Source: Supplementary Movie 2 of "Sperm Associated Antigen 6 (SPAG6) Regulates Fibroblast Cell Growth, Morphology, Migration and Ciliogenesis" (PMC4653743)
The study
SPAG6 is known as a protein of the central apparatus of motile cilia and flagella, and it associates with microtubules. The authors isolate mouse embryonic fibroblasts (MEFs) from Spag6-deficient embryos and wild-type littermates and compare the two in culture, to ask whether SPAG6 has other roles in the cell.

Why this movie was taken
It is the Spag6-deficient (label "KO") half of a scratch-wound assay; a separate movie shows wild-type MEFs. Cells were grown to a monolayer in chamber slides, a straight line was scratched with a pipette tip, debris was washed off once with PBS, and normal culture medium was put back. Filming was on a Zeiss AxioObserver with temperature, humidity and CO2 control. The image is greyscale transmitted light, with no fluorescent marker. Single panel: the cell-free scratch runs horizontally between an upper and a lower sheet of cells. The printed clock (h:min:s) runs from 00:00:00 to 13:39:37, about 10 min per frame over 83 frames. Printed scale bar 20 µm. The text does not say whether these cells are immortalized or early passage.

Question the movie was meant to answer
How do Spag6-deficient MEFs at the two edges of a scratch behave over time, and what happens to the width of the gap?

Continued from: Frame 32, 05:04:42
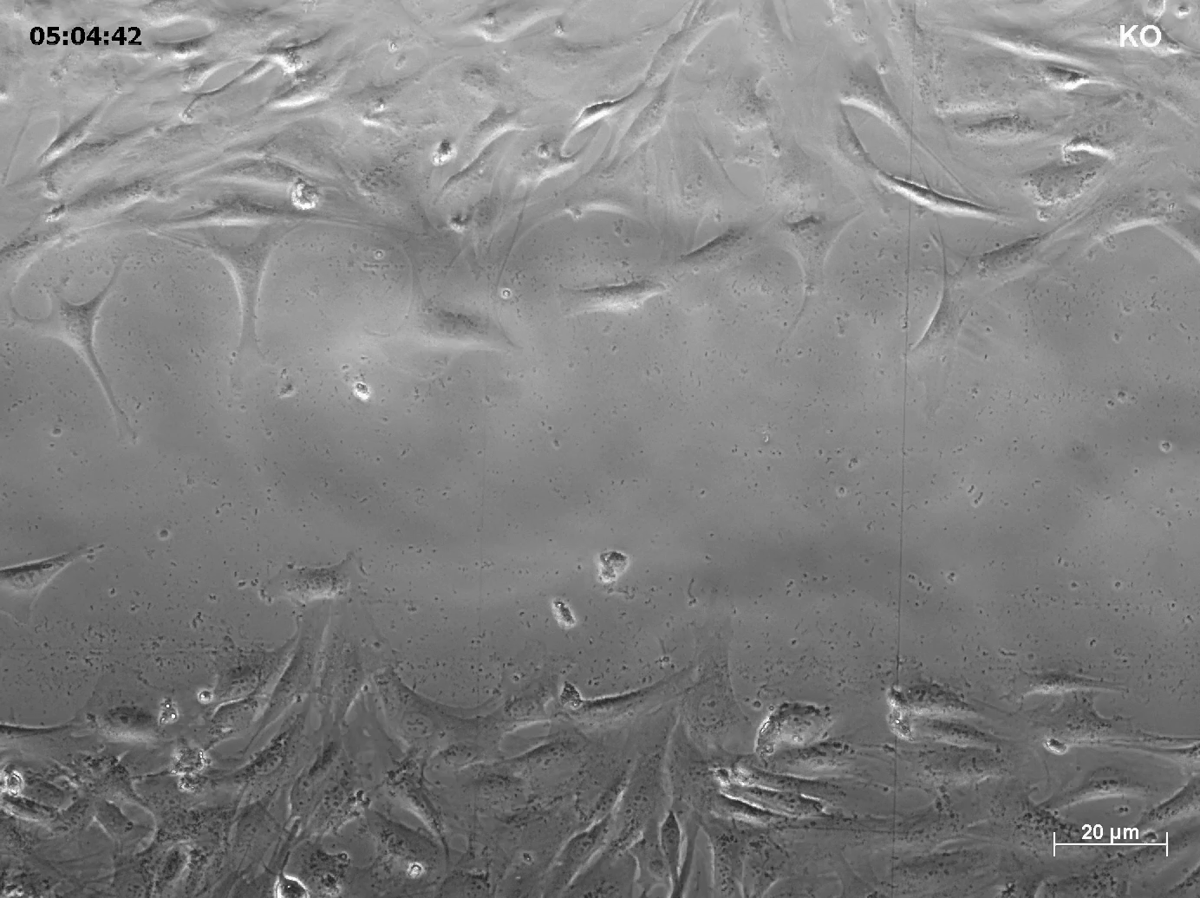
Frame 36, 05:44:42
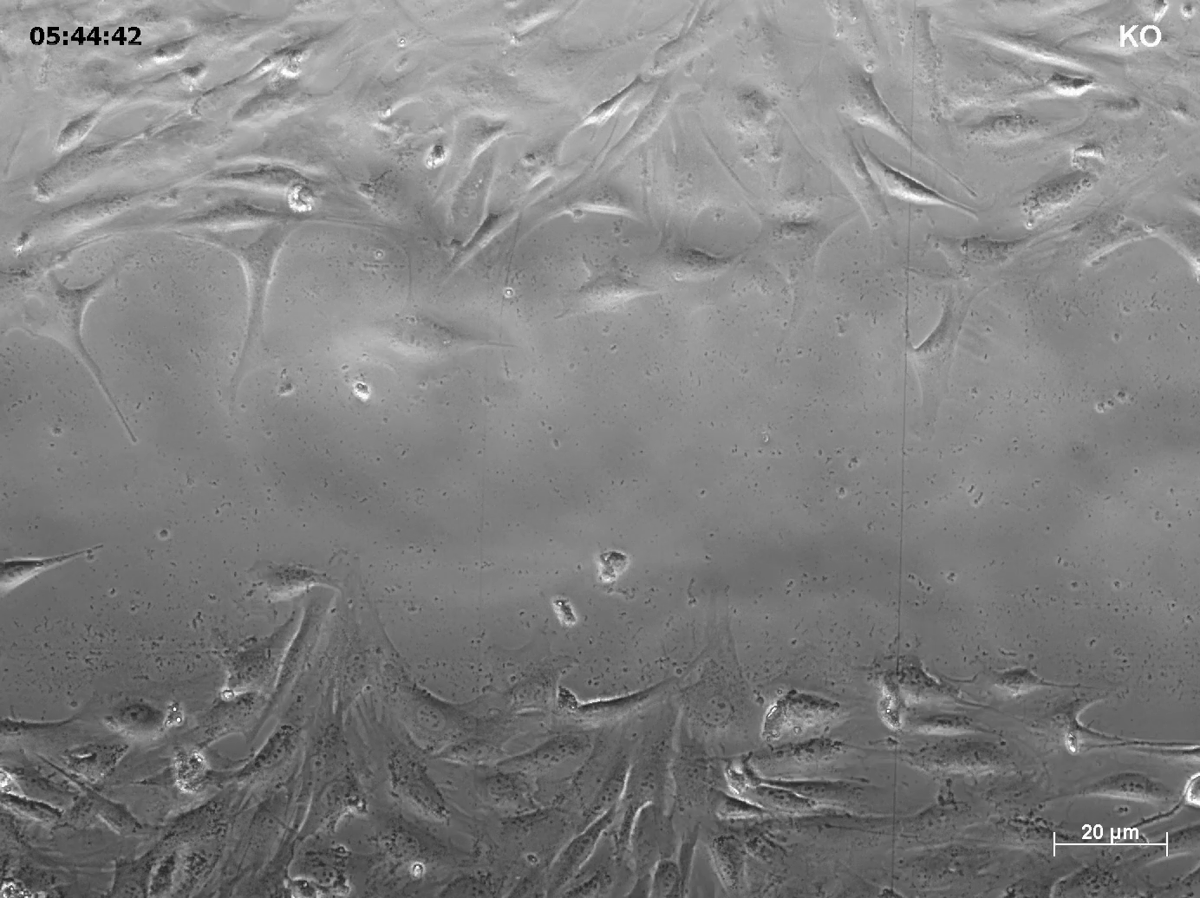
Follower cells, rather than their leader, now carry the lower front. The leader stalls and draws back a few micrometres along the wound, while elongated cells behind it bundle into a tighter stream and extend thin lamellae up to its level. The shared alignment fits contact guidance, although transient adhesions could also hold the group together. The second lower point also lengthens its faint lamella.

Elsewhere, movement is often misdirected. A lower-edge spindle cell shifts roughly 8 µm along the wound, and the upper cell that had turned sideways flattens while sliding along it. A neighbouring detached cell becomes multipolar. These knockout cells still move, but hold a wound-facing axis poorly; without wild type, that cannot be assigned to SPAG6 loss. New protrusion continues as a crescent-shaped upper cell spreads a lamella into the gap and another spindle cell pushes up to the margin.

A lower-sheet cell becomes refractile and rounded in the last 10–20 minutes, possibly entering mitosis. The isolated cell loses its lamella and narrows; most of the wound remains open.

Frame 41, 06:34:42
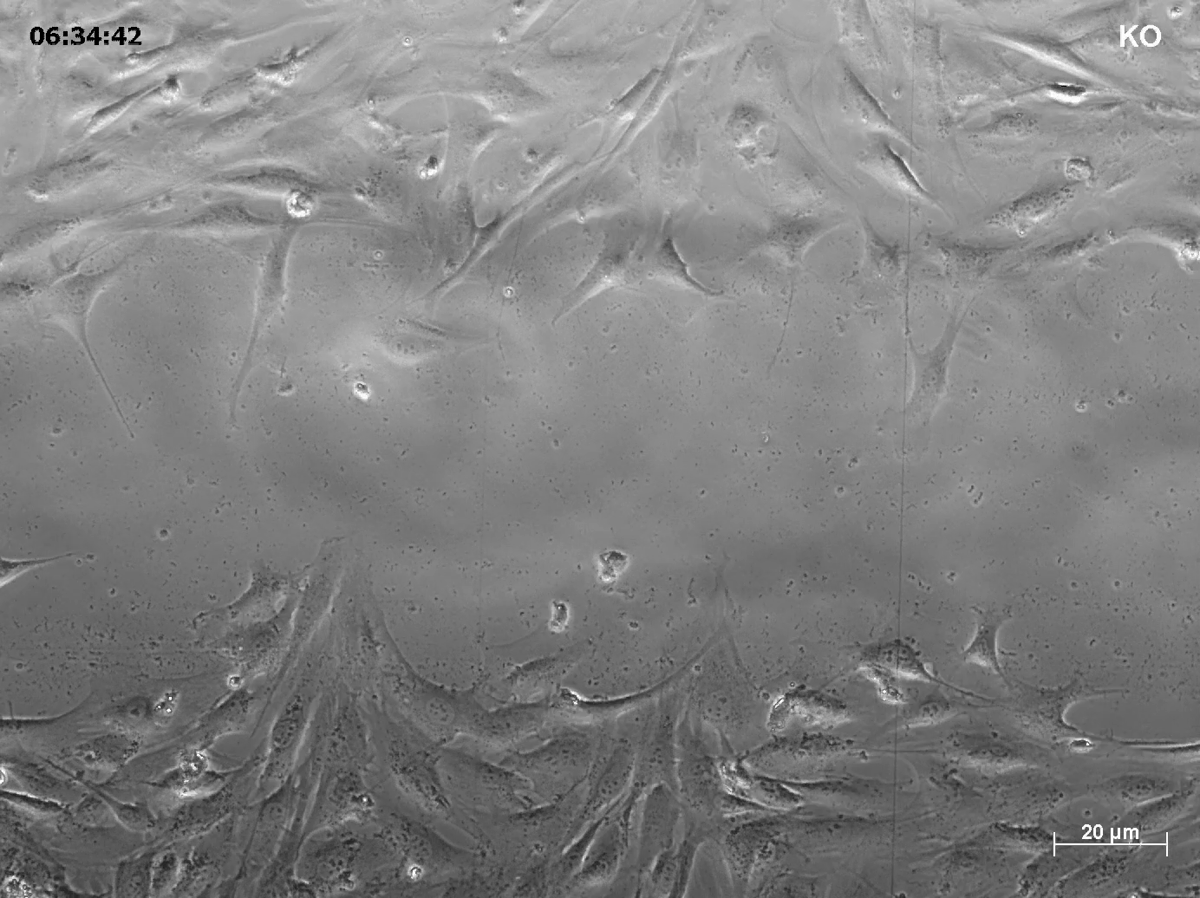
Knockout fibroblasts are now correcting their direction, which tempers the earlier impression of poor wound-facing polarity. A lower-edge spindle cell lying along the wound sends a process into the gap by 06:04, narrows behind it, and by 06:34 has turned nearly 90° behind a small forked front. Repolarization within an hour fits new actin protrusion and adhesion on the free side with release of the old ends, so losing SPAG6 does not block it.

At the upper margin, the crescent-shaped cell moves its body roughly 7 µm into the lamella it had laid down, again protrusion first and contraction after. The divided leader's anchored sister gives up its broad arms and shifts its body into its long process, while the three-pointed daughter stays put. Two neighbouring upper cells turn processes toward the gap without moving far.

Below, the former leader falls back against the stream as follower lamellae pass it by a few micrometres. The rounded cell re-spreads, but lies too near the field edge to confirm division. Most of the wound remains open.

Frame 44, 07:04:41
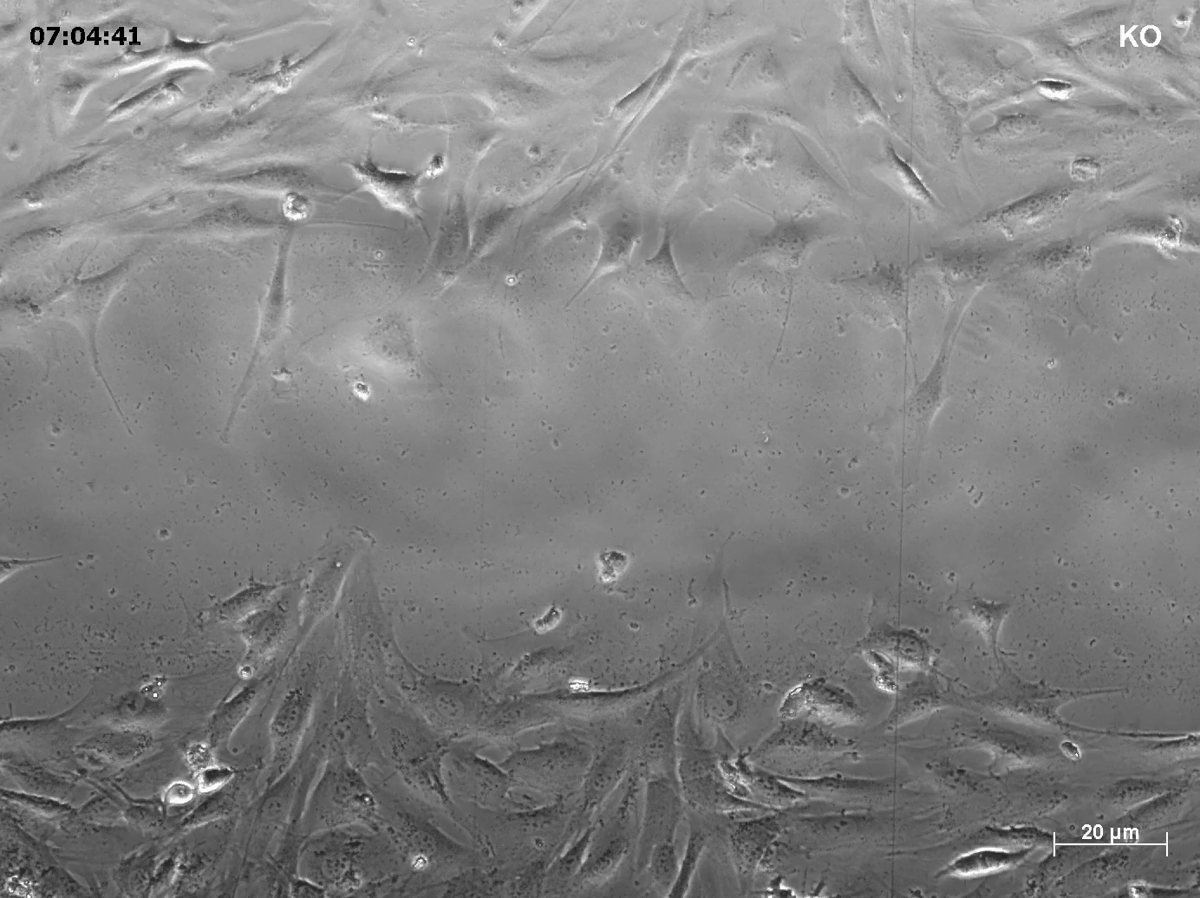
Cell division and contraction interrupt migration again, so the knockout sheet gains little ground. A lower-sheet cell beside the stream thickens by 06:44, becomes refractile by 06:54 and is two compact bodies by 07:04, most likely in cytokinesis. Another lower cell brightens into a spindle, and an upper cell just behind the margin pulls into a dense, spiky body within 20 minutes; either could be entering mitosis, but myosin contraction alone would look similar.

The best progress comes from two spindle-shaped upper cells already in the wound. One narrows and carries its body roughly 5 µm forward on a lengthening tail; the other thins its rear and lengthens its leading process slightly. The cell lying sideways nearby broadens into a flat sheet without advancing.

The two upper cells that had turned toward the gap partly retract their processes. Follower cells of the lower stream converge on one tip, whose edge folds up while barely advancing, as in ruffling when new lamella adheres poorly. Most of the wound stays open.

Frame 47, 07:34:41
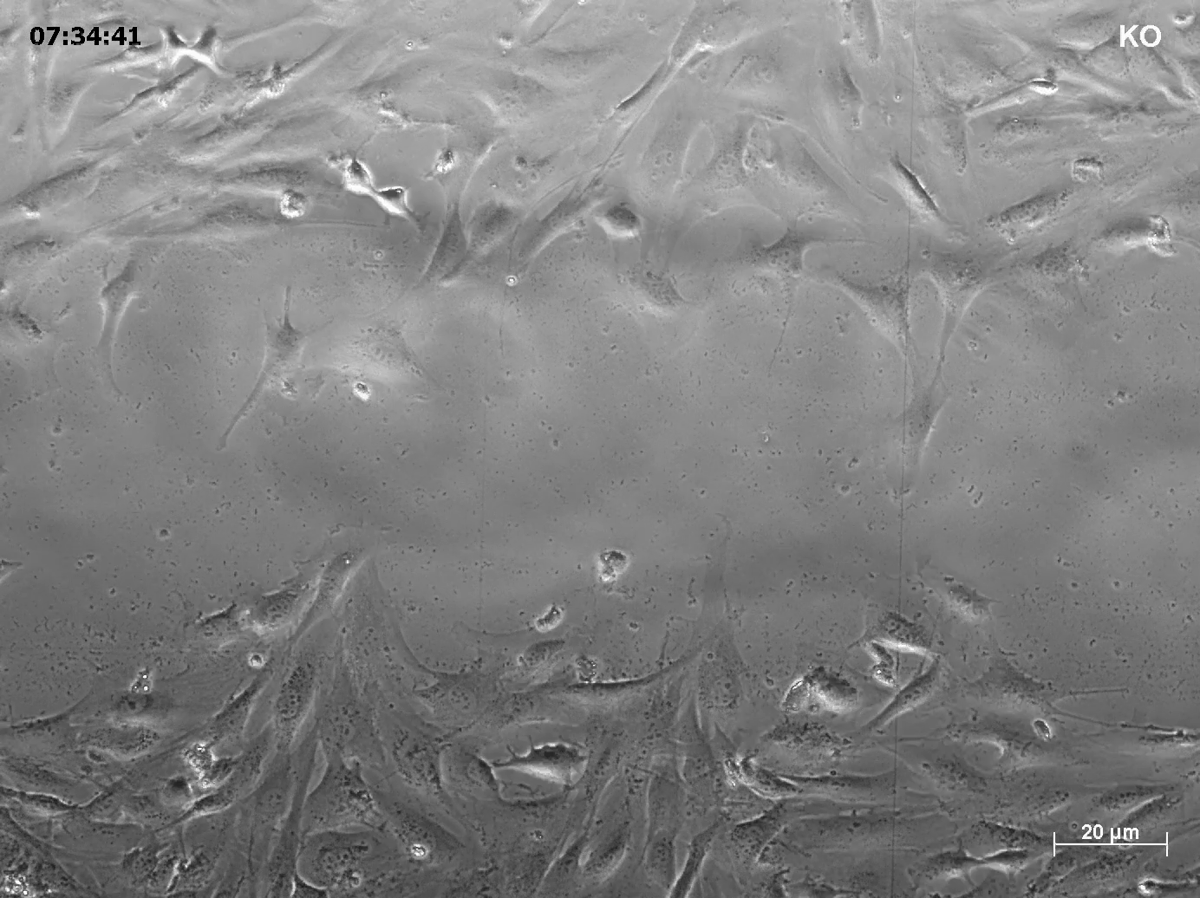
Knockout fibroblasts complete the rear-release step of crawling here. A spindle-shaped upper cell keeps its long tail on the margin past 07:24, then loses that anchor within about 10 minutes. Its rear shortens by more than 10 µm by the printed bar and its body moves forward several micrometres, while its leading tip barely shifts. Myosin contraction and adhesion turnover probably drive this, so rear release limited this cell more than protrusion did. Across the upper margin, another leader advances about 4 µm and a neighbour extends a process along its tail.

Both doubtful contractions from earlier now look mitotic: the lower spindle is two bodies by 07:14 and re-spreads, while the spiky upper cell becomes a joined pair. The two upper cells that had turned toward the gap diverge, one compacting into a teardrop, possibly mitotic entry, the other moving forward as a flat sheet. The lower stream's ruffle flattens into faint lamella without clear advance, and most of the wound remains open.

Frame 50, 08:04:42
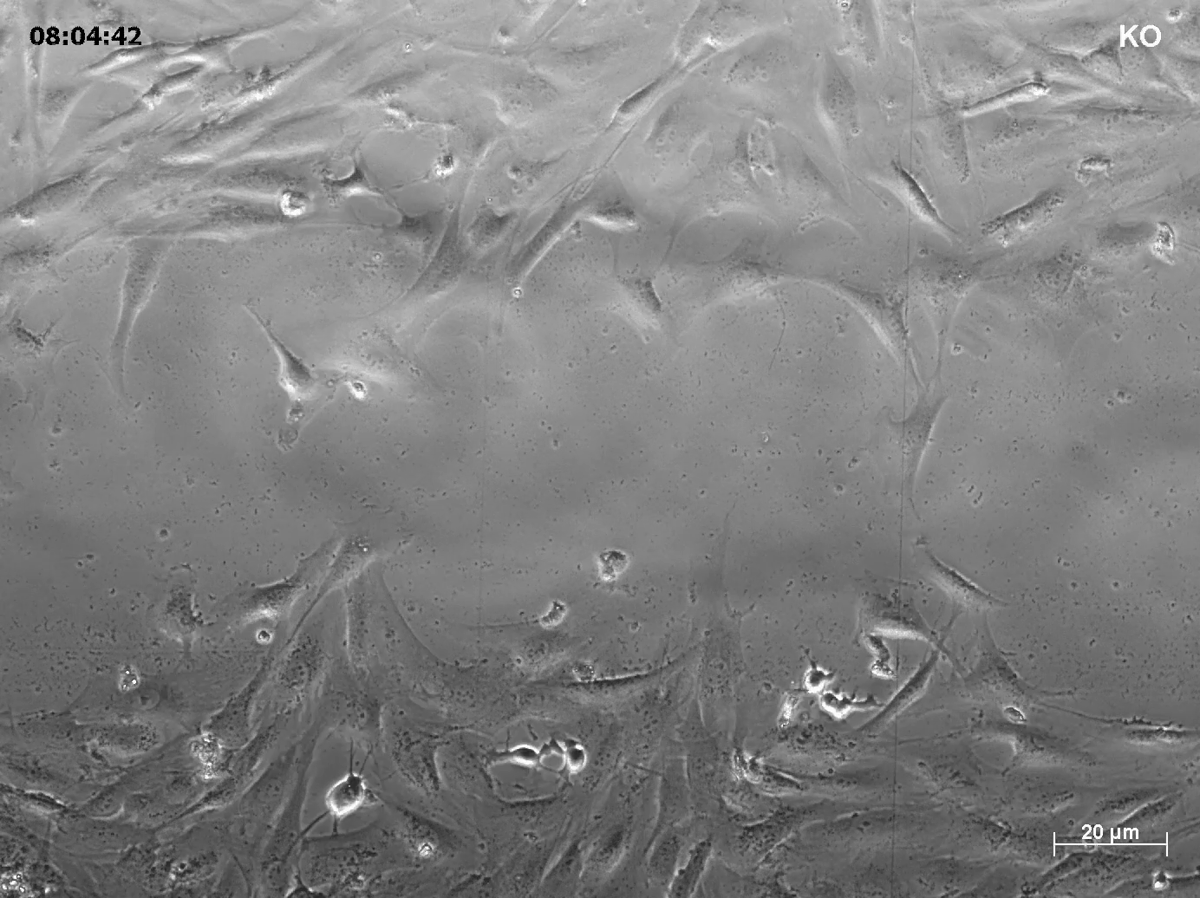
Mitosis takes over again, especially in the lower knockout sheet. Two contracted lower cells compact by 07:44. One is dividing by 07:54, the other rounds then and is two bodies by 08:04. A third, behind the stream, rounds in the last 10 minutes with retraction fibres attached. The joined upper pair re-spreads and draws apart, leaving a thin strand that probably reflects late cytokinesis. The upper teardrop flattens into a spindle without visibly dividing, so contraction now fits it better than mitotic entry.

In the wound, the upper cell that released its tail earlier holds its long leading process past 07:54, then collapses it while its body thickens and shifts about 6 µm forward. Loss of front adhesion under myosin tension would do this, as could mitotic rounding. The farthest upper leader gains about 4 µm. A lower-edge cell extends a process obliquely into the gap, but one beside the stream drifts sideways and the stream's tip barely advances, so about half of the original wound area is still cell-free.

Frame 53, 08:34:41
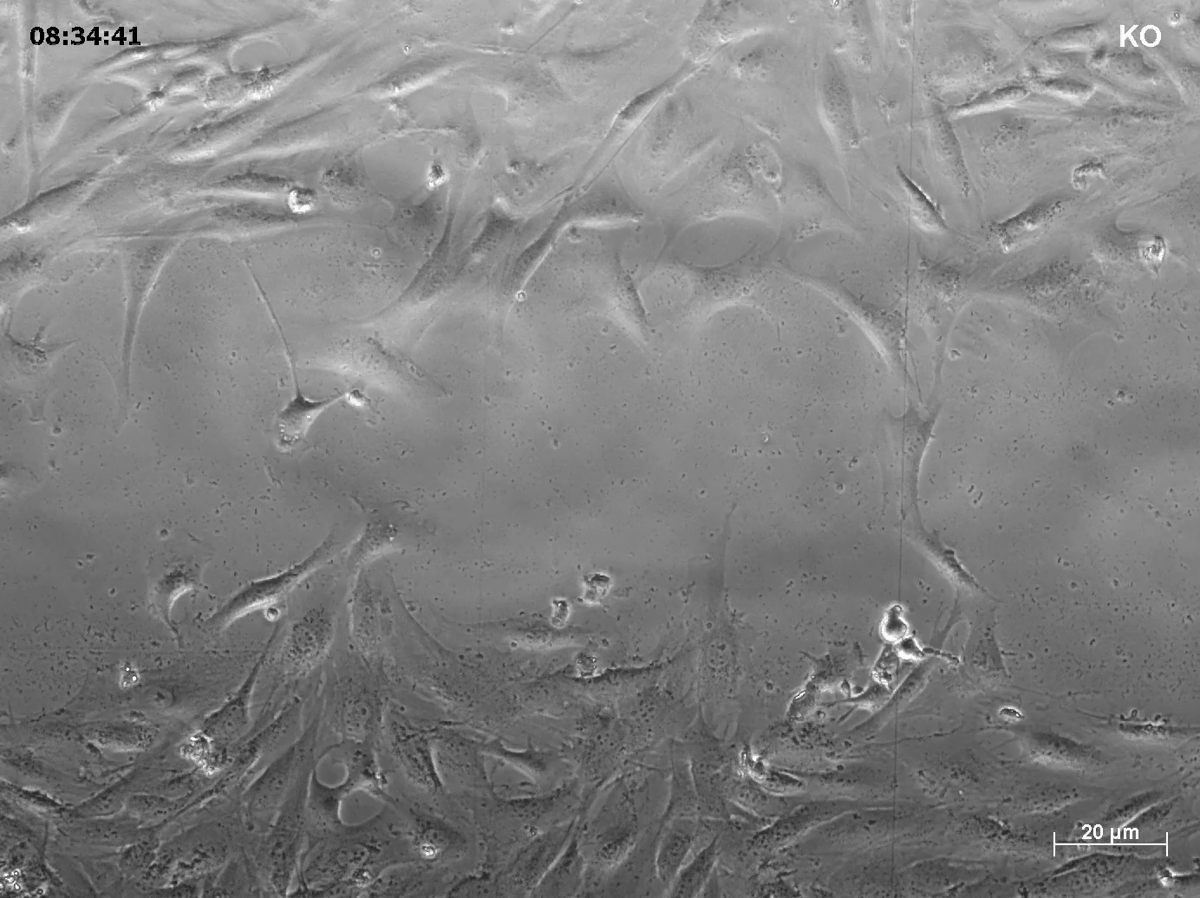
Knockout fibroblasts from opposite sides now appear to meet across the wound for the first time. The farthest upper leader thins into a long process, and by 08:24 its tip seems continuous with the tapered end of the lower-edge spindle cell facing it. Either adhesion or simple overlap would look like this, but contact could now restrain protrusion from both cells.

The other upper leader moves its body about 8 µm by the printed bar into its own front, without rounding, so contraction now fits its earlier collapse better than mitotic entry. Its thin rear process lengthens back toward the margin, so its rear is not released along with the advance. At the lower stream, the tip cell gains about 3 µm behind a ruffling lamella.

Mitosis continues below. The cell behind the stream is two bodies by 08:14 and re-spreads within 20 minutes, and the pairs divided earlier flatten too. A lower-edge cell near the bridge draws in from a flat shape by 08:14, is rounded by 08:24 and is two bodies by 08:34, one round and one already stretching along the old retraction fibre. The central wound stays open.

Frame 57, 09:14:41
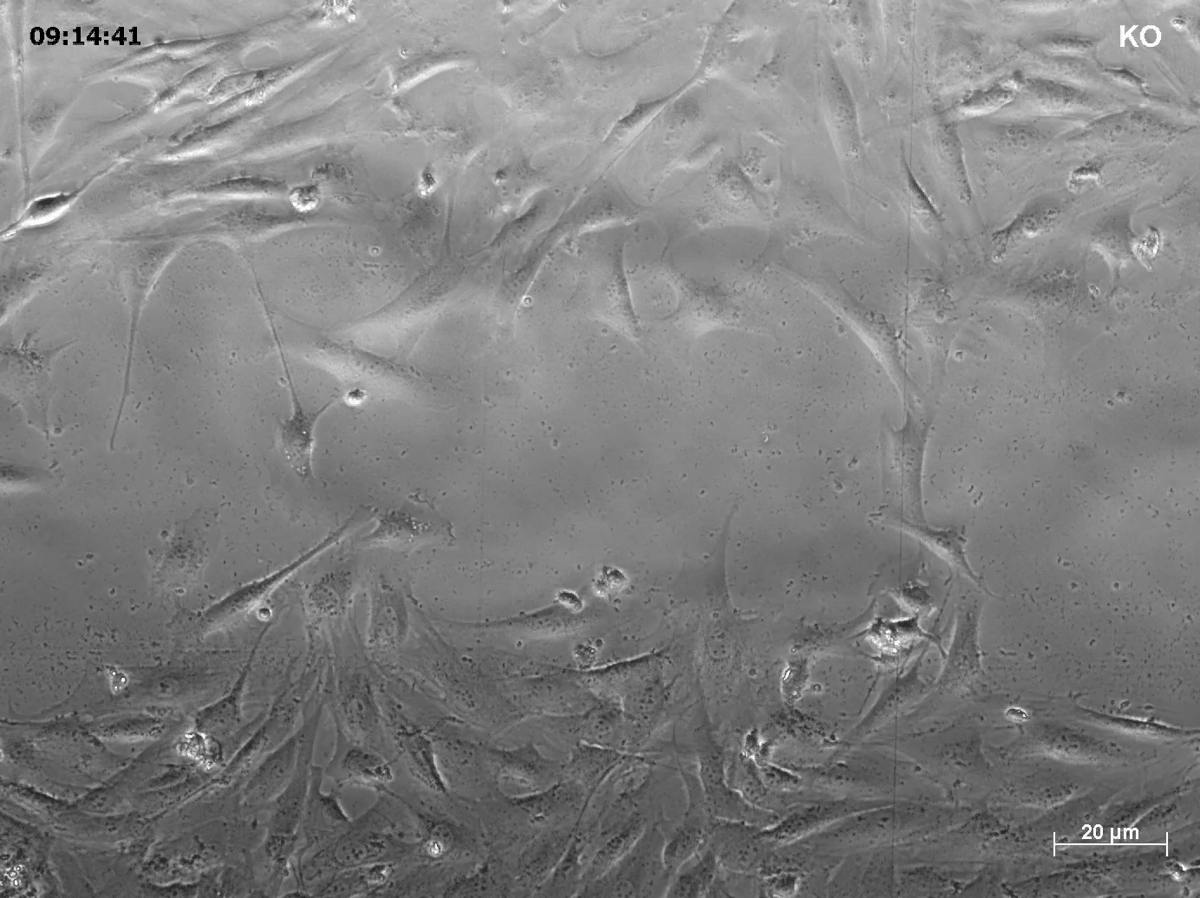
The contact across the wound holds, but it redirects the lower knockout cell. The upper leader's tip stays against that cell and its flank spreads a thin lamella, while the lower spindle cell sends a process sideways from 08:44 and by 09:14 has a forked end along the wound. Contact inhibition of locomotion, known in fibroblasts, could cause this turn, but so could ordinary reorientation. Behind it, another lower cell thickens and follows toward the bridge.

In the lower stream, the tip cell also turns, extending about 8 µm along the wound, while a follower's body moves up roughly 7 µm, so again the leader changes heading as the group advances. A contracted cell beside the stream flattens into a faint sheet.

The newly divided lower-edge pair leaves mitosis unevenly. The gap-side daughter spreads a broad ruffling fan into free space by 08:54, then draws part of it back but stays flat. Its sister re-spreads more slowly, angular and contracted beside a granular cell that was already there. The released-tail upper leader gains about 4 µm, and a far upper-sheet cell becomes refractile, possibly entering mitosis. The central gap persists.

